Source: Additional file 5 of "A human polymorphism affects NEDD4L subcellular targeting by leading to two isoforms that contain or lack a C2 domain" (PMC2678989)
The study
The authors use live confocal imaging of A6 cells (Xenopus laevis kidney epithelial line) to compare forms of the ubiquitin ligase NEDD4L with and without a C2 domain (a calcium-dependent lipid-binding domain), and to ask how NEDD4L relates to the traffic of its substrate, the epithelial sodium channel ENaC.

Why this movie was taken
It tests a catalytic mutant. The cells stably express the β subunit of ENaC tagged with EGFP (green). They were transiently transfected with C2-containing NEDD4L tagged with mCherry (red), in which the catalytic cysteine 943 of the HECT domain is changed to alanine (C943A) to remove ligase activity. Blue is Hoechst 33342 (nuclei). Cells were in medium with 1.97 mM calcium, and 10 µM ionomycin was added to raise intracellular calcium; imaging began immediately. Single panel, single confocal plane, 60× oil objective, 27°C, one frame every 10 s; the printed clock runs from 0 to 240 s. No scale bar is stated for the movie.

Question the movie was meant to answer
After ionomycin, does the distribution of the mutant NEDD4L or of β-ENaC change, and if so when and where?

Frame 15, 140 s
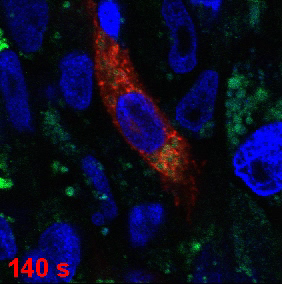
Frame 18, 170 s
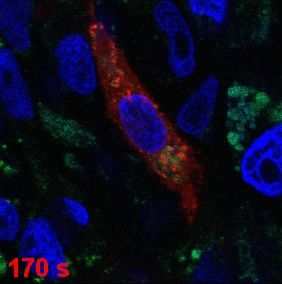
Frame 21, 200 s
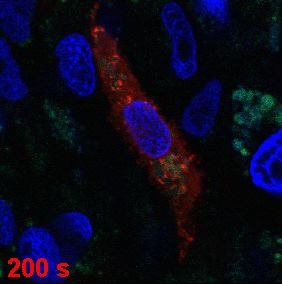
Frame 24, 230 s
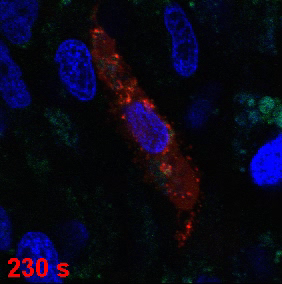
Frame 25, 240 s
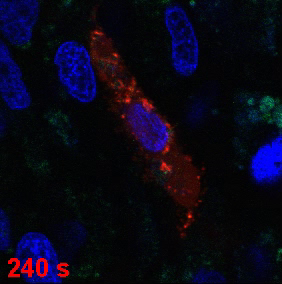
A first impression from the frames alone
Mutant NEDD4L loses its nuclear exclusion late, well after membrane recruitment. Seen: the ligase is strongly excluded from the nucleus until about 140-170 s. An even nuclear signal then builds while the cytoplasm dims, from about 0.3 of the cytoplasmic level at 170 s to nearly 0.5 at 200 s (earlier measurements), and it is higher at the end. The nucleus is crisp and near full size until about 210 s, so out-of-plane cytoplasm is unlikely to explain the first part. Inference: weaker export, leakier nuclear pores or calcium-modified transport. It need not depend on catalysis, since companion movies without the mutation show a similar trend. The rise after 210 s is less secure because the nucleus is then cut near its cap.

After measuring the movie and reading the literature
Cytoplasmic ligase seeps into nucleus after calcium surge
In three of three filmed cells, one per movie, a large enzyme normally kept out of the nucleus showed rising nuclear signal one to three minutes after a forced calcium rise, with the working enzyme as well as the inactive mutant; only one of the three cells excludes a focus artefact by an internal control, and the cause was not tested.

The tests that would settle the cause (inert large protein, vehicle or calcium-free control, viability dye, export inhibitor, z-stack) were never filmed and cannot be run here. What follows concerns three cells, one per movie.

NEDD4L with its C2 domain is a large cytosolic ligase, clearly kept out of the nucleus at the start. The first reader said that the catalytic mutant loses this exclusion late. It does: in the main movie the nuclear-to-cytoplasmic red ratio stays at 0.12-0.17 between 70 and 160 s, then climbs to 0.37 at 200 s and 0.71 at 240 s; nuclear red doubles in absolute terms (18 to 37) while other nuclei stay at about 4.

Focus is the main worry. At 20-60 s the ratio also rises, to 0.36, as the nucleus blurs; that red is patchy and reverses. The late signal is even and begins with a sharp nuclear edge, but nuclear area is already falling, so this movie alone is not decisive.

One of the three cells is decisive. In S4, with active NEDD4L, nucleoplasmic red more than doubles between 57 and 143 s (18.1 to 39.9) as cytoplasm falls (64.5 to 46.5). Nuclear area is steady, and the nucleoli scarcely change (14.5 to 18.9), standing out as dark holes. Haze cannot fill nucleoplasm and spare nucleoli. S3, also active enzyme, shows the rise too (to 0.88) but with focus drift. So the rise appears in 3 of 3 cells, is secure in 1, and does not require the mutation.

The cause is untested. The pool approaches the cytoplasmic level without exceeding it, which favours a weakened nuclear barrier or transport under calcium overload. Against a simple equalisation, S4's ratio later slips from 0.91 to 0.76. Cell damage may contribute: cell red falls 47-64%, red just outside the cell rises slightly in 2 of 3 movies, and chromatin coarsens in S4, though not in the main movie. Regulated shuttling, or cleavage that frees the tag, is not excluded.

The paper's text describes only membrane and vesicle steps. Its two EGFP-NEDD4L-C2(+) cells at 90 s have dark nuclei: compatible with the timing, but not support. Additional file 2 is mixed. Figure 6, a schematic, was not opened.

The nearest paper opened, PMC5058721, shows ionomycin driving m-calpain into nuclei over two hours. New here are the protein, the live minute-scale course and the independence from ligase activity. It is a modest, unremarked observation, a new case of a known kind.

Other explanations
(1) Regulated change in NEDD4L shuttling (export lost or import gained), about 20%. For: even, nucleolus-sparing signal with a smooth time course. Against: no accumulation above cytoplasm; no direct test. (2) Dying or permeabilised cell, overlapping with the leading explanation, about 45% that it contributes. For: total cell red falls 47% (main), 52% (S3), 64% (S4); red just outside the cell rises slightly in S4 (1.91 to 2.84) and S3 (0.05 to 0.29); chromatin coarsens in S4. Against: no such halo rise in the main movie (4.58 to 4.60); membrane label and outline are kept; green outside the cell fades too and the paper mentions partial EGFP bleaching. (3) Focus or haze alone: about 20% for the main movie, about 30% for S3, under 5% for S4. (4) Cytoplasm merely dimming: rejected, nuclear red rises in absolute units in 3 of 3. (5) Cleaved free mCherry entering: about 15%; the tag is excluded at time 0, so cleavage would have to happen during the movie; not tested. (6) Dependence on C943A: rejected as a requirement, since 2 of 2 active-enzyme cells show the rise, 1 of them cleanly. A smaller effect of the mutation on timing cannot be judged from one cell per condition.

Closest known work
Nearest opened paper: PMC5058721 (passages): ionomycin moves cytosolic m-calpain into the nucleus of MCF10A cells. Same stimulus and direction; differs in protein, in dose and time (0.75 µM or more, 2 h), and in method (fixed immunofluorescence). Left as new: the protein (NEDD4L), the minute-scale live time course after membrane recruitment, and independence from ligase activity, in three cells. PMC2678989 (source, opened): same cells, nuclear entry not mentioned in the text read. Abstract openings only: PMC5849316 (calcium/ionomycin-induced nuclear translocation of CacyBP/SIP), PMC4375889 (inert cargo crosses pores more readily when Nup153 is reduced), PMC6048903 (copines to the membrane). Nedd4 shuttling and calcium-induced barrier failure in neurons are memory leads that checks did not retrieve; no hit reported calcium-induced nuclear entry of NEDD4L, but the search covers only open titles and abstracts.

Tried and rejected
Cytoplasmic dimming alone: rejected (absolute nuclear rise, 3 of 3). Hoechst bleed-through into red: rejected, other nuclei stay about 4 in red in the main movie and below 1 in S3 and S4. Repeated frames: none. Focus: explains the 20-60 s transient in the main movie and a similar one at 20-38 s in S4; contaminates the main movie after 210 s and S3 from about 60 s; not the S4 rise. Leakage out of the cell: not rejected; outside red rises slightly in 2 of 3 movies, correcting my first draft, which said there was no halo. Mutation-specific delay: onset about 60-65 s (S4), 60-90 s (S3, confounded), 165 s (main), one cell per condition, so no conclusion. S3 dark spot at 390-420 s (core 5th percentile 5-8 against median 31-33) may be a nucleolus or a vacuole, so is not used as a control. The first core mask at 30-50 s was broken by chromatin holes; convex hull used in a check.

